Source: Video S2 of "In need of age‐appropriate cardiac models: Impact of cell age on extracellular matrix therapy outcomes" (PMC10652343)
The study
The authors grow cardiomyocytes from human induced pluripotent stem cells (line DiPS 1016 SevA), keep them in culture for about 3, 6 or 14 months, and test how cells of each age respond to solubilised ECM from young human left ventricles, with or without infarction-like stress.

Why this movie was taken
It belongs to the unstressed experiment, in which cells were cultured for 10 days with or without ECM and their spontaneous beating was recorded. Green is most likely Fluo-4, a dye that brightens when calcium rises; the caption does not name it. Wide-field fluorescence, one field, no labels. The paper's recordings used 30 ms exposures for 30 s; the interval and scale of this file are not given. The text cites Videos S1 and S2 together for 3-month and 14-month cells; from that order this is probably ECM-treated 14-month cells, but cell age, treatment and dose are not confirmed.

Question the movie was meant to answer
Does the calcium signal change during the recording, and if so, where and with what rhythm?

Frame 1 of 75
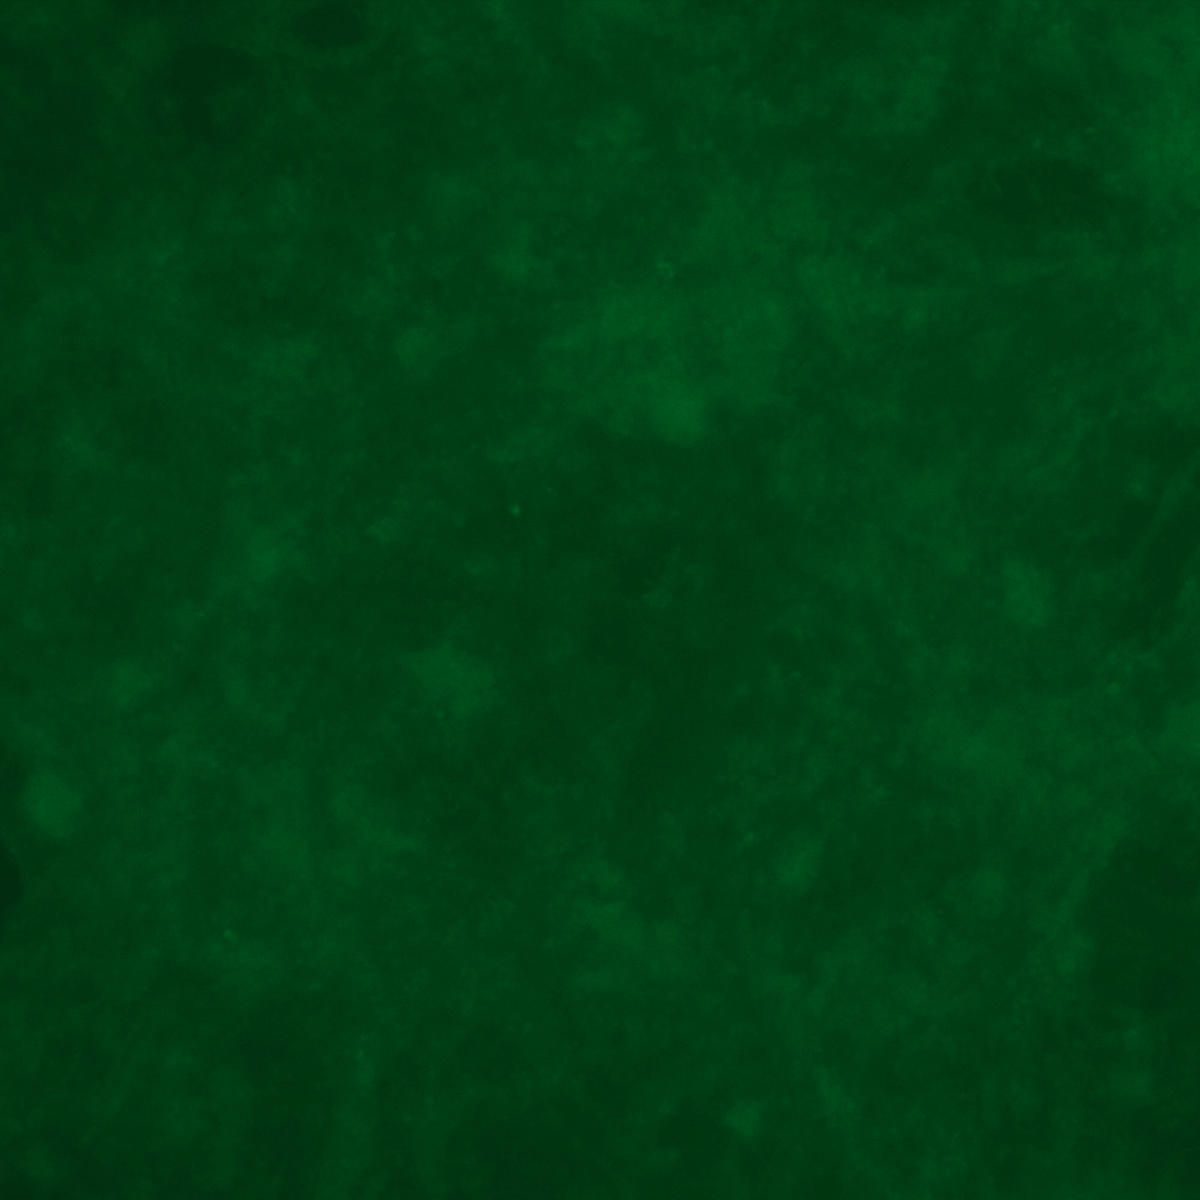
The culture is a nearly continuous sheet of cardiomyocytes made from human induced pluripotent stem cells, and no part of it is caught in an obvious local firing event. Its cytosolic calcium may be at rest or still falling after an earlier beat. The dye, most likely Fluo-4, gives a dim, diffuse signal almost everywhere, with no region standing out as an active cell or a wavefront. One frame cannot show which phase the sheet is in, since a silent sheet would look the same.

In cardiomyocytes generally, each action potential opens L-type calcium channels, and the entering calcium triggers ryanodine receptors to release more from the sarcoplasmic reticulum. Calcium binds troponin C and the sarcomeres shorten; SERCA and the sodium-calcium exchanger then clear it. Cells like these often fire without a stimulus, and gap junctions can pass the excitation on, so a well-coupled sheet should brighten almost together, while poorly coupled cells should flash separately.

The slightly brighter, roughly cell-sized patches may be thicker or more heavily dye-loaded cells, or cells with higher resting calcium; the darkest areas are probably thin or sparsely covered. Single-wavelength, wide-field brightness cannot separate these, so the informative measure is change over time. The recording now tests whether these cells, probably aged 14 months and ECM-treated, beat spontaneously, how regularly, and how well they are synchronised.

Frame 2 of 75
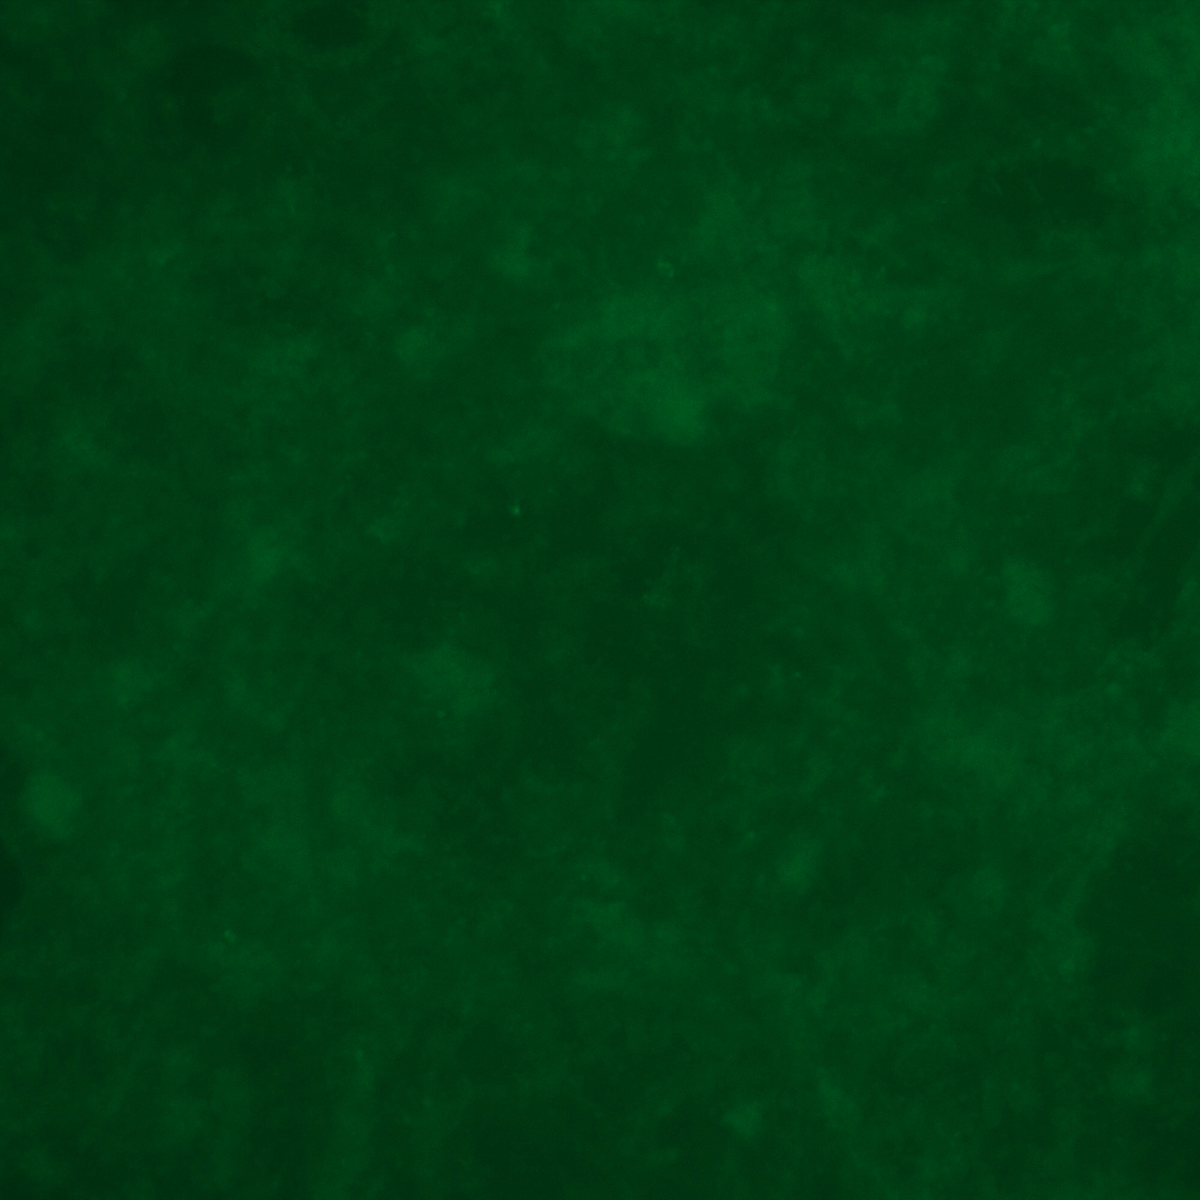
The sheet is probably finishing recovery from a beat that came before the recording. The dye signal falls by about 3% between these two frames, in every part of the field, and by less in the darkest areas. Fine structures also settle sideways by a tiny amount, as they would in a sheet that is still relaxing. No cell fires and no calcium wave enters. The same cell-sized patches stay brighter and the same thin areas stay dark, which favours fixed differences in thickness, dye loading or resting calcium over cells caught in the middle of a transient.

A decline like this fits SERCA and the sodium-calcium exchanger removing the last of a calcium load, so frame 1 was probably late in recovery rather than fully at rest. A lamp or exposure change could also dim the whole field almost in proportion, although it would not move the structures. Two frames, with an unknown interval, cannot show whether another beat will follow.

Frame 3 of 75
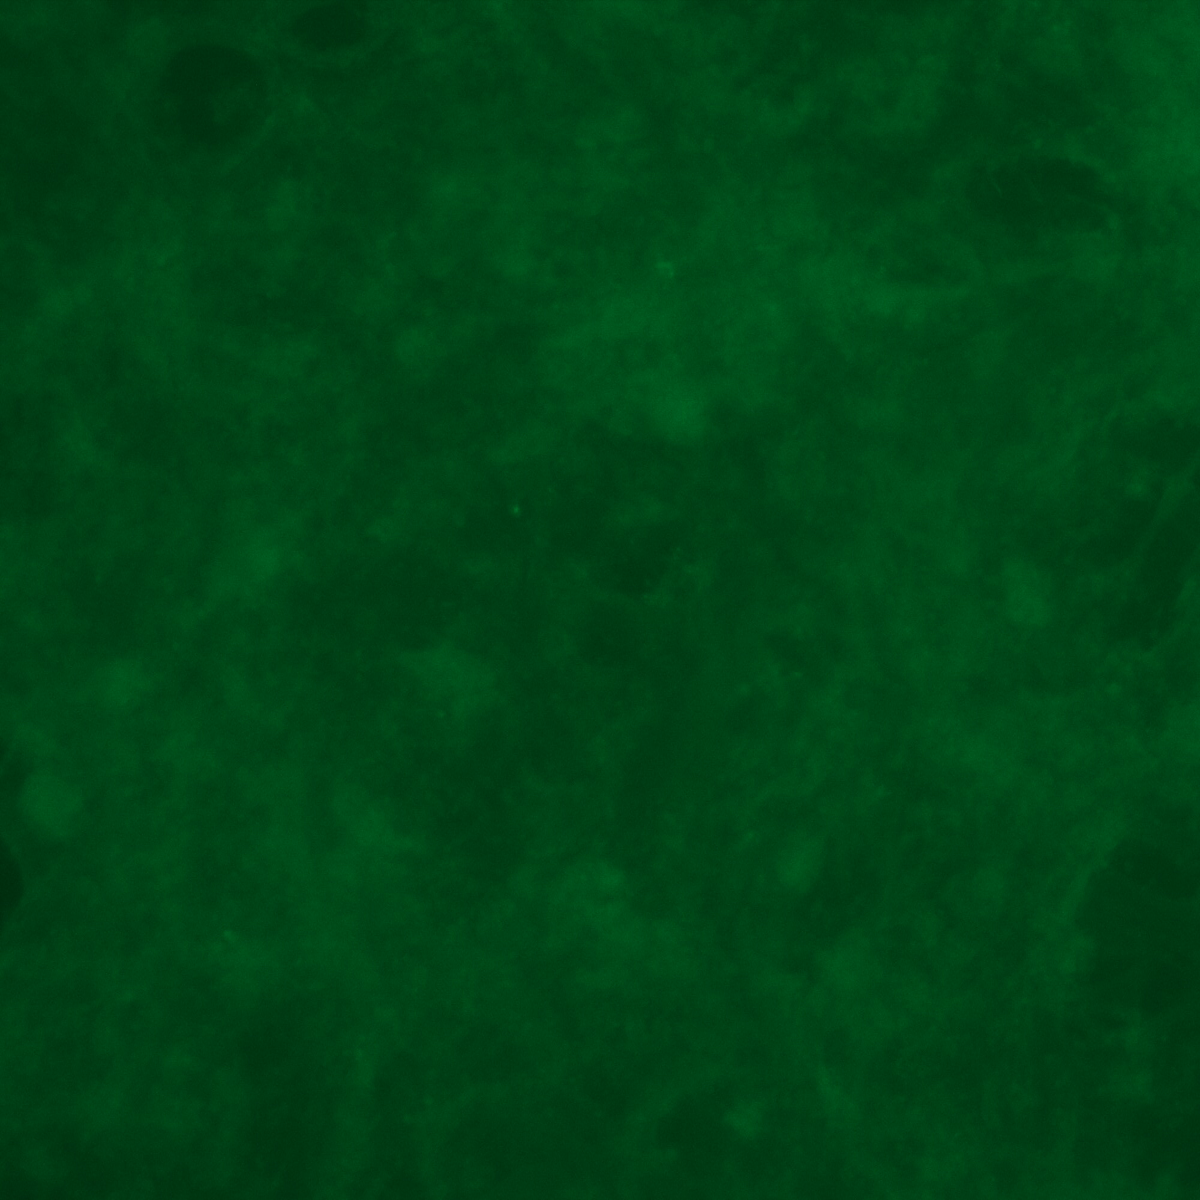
The sheet is starting a calcium transient. The dye signal rises by about 11% in one frame interval, in every part of the field, most strongly in cells right of centre and toward the lower left, with no wavefront crossing. Several dark oval areas gain only about half as much, so they now stand out as dark islands with clearer borders. A lamp flicker should scale the whole field in proportion, so this uneven gain favours a real calcium rise, although a small focus shift from contraction could add to it.

If so, the cells are probably receiving excitation within one frame interval, through gap junctions or from a pacemaker region outside the field, and releasing sarcoplasmic reticulum calcium together. The islands may be gaps, thin areas or non-myocytes that do not fire; in wide-field imaging, some of their gain is probably light spreading from active neighbours. The older bright patches gain slightly less in proportion than their surroundings, which fits fixed dye loading or thickness. A silent culture now looks less likely, but one rise gives no rhythm and may not be the peak.

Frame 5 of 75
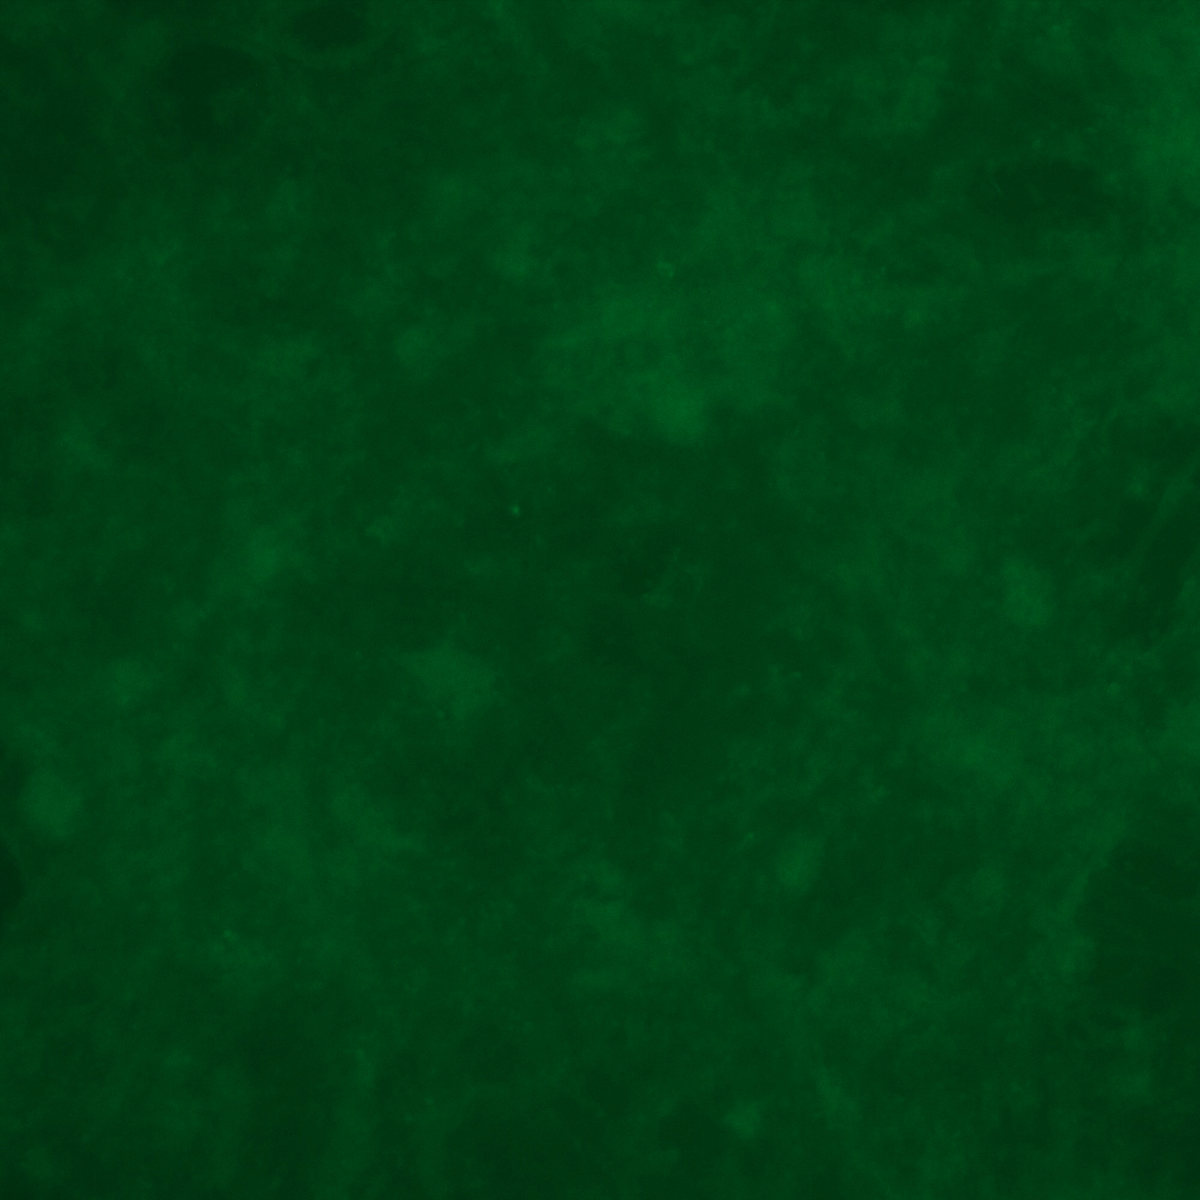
The sheet is now clearing the calcium it released at frame 3. The dye signal slips by less than 1% to frame 4 and then falls by about 5% to frame 5, most in the cells that had gained most, right of centre and toward the lower left. The oval islands lose their sharp borders because the cells around them dim toward the islands' own level, which supports the idea that the islands took a smaller part. Frame 3 was therefore at or near the sampled peak rather than the start of a larger rise.

The sheet also contracts. Fine structures are displaced most at frame 4, by roughly a thousandth of the field's width at most, and are still partly displaced at frame 5. Movement thus peaks after the calcium signal, as expected if crossbridges take time to build and release force.

A rise within one frame and a fall over at least two fits a calcium transient, in which release through ryanodine receptors is fast and removal, probably by SERCA and the sodium-calcium exchanger, is slower. Bleaching could not produce the rise. No wavefront retreats across the field, so the cells recover roughly together. One transient shows activity but still gives no beat interval.

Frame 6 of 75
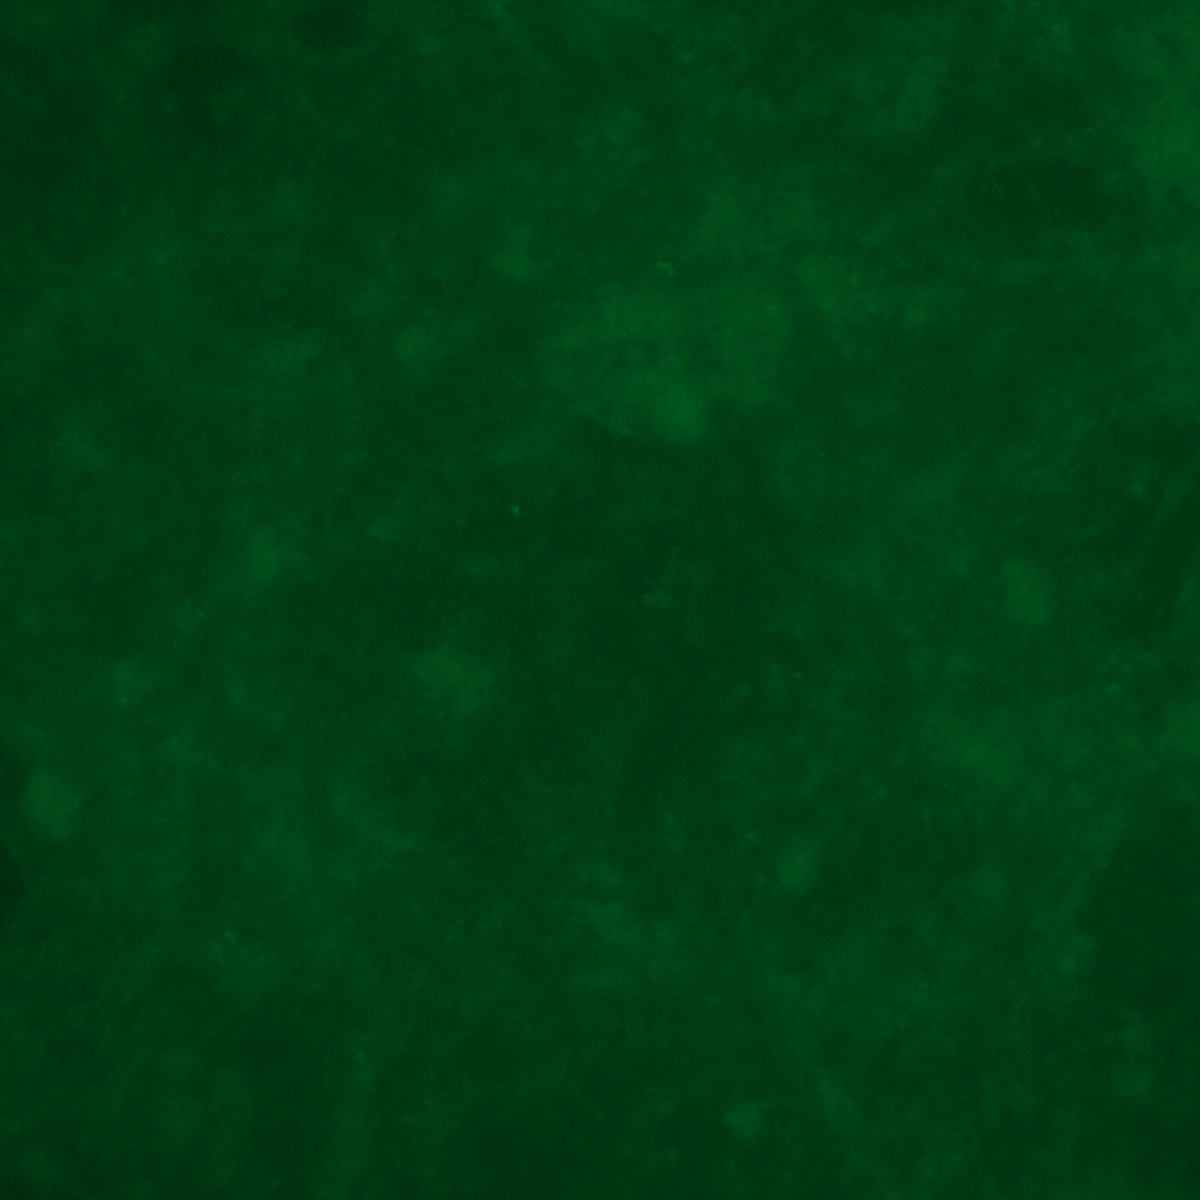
The sheet is still lowering its calcium, now in the tail of the transient that peaked near frame 3. The dye signal drops by about 4% across the whole field, a step about two thirds the size of the previous one, and the fixed bright patches lose about as much as the cells around them. The dark islands lose least, as they also gained least. Removal that slows as cytosolic calcium falls would give smaller steps of this kind.

The fine structures displaced at frames 4 and 5 have returned almost to their earlier positions, so the sheet has probably relaxed. Recovery has now taken about three frames against a rise within one, which strengthens the case for fast release followed by slower removal, probably mostly by SERCA returning calcium to the sarcoplasmic reticulum. The sheet is back at the signal level of frame 2. No region re-brightens and no wave enters, so a second beat has not begun and the rhythm is still unknown.

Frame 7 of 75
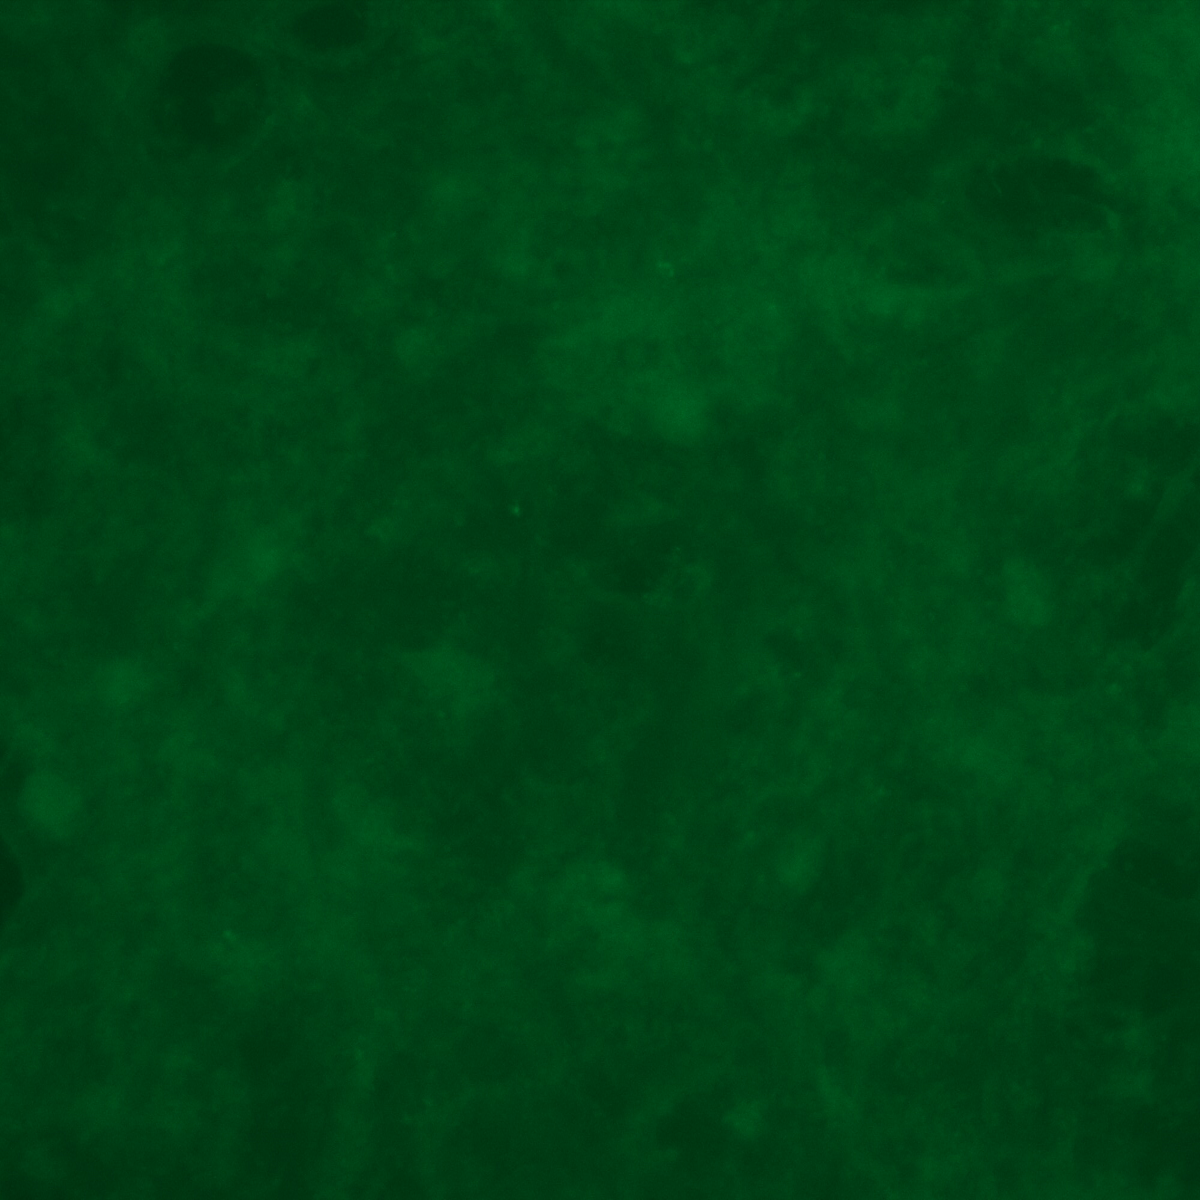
The sheet is starting a second calcium transient, before or just as it finishes recovering from the first. Between frames 6 and 7, the dye signal rises by about 9% across the field at once, again rather more between the fixed bright patches, and no wavefront crosses. The same oval islands, and the broad dark area near the lower right edge, gain only about half as much and regain clear borders. This repeat of the frame 3 pattern favours a real beat over lamp flicker and suggests that the same cells fire each time while the islands contribute less.

The upstroke again fits within about one frame interval, consistent with coupled cells releasing sarcoplasmic reticulum calcium together, although contraction may also shift the focus. The two rises are four frames apart, giving a first estimate of the beat interval. Frame 7 may not be the peak, and with so few samples per beat, one interval cannot show whether the rhythm is regular.

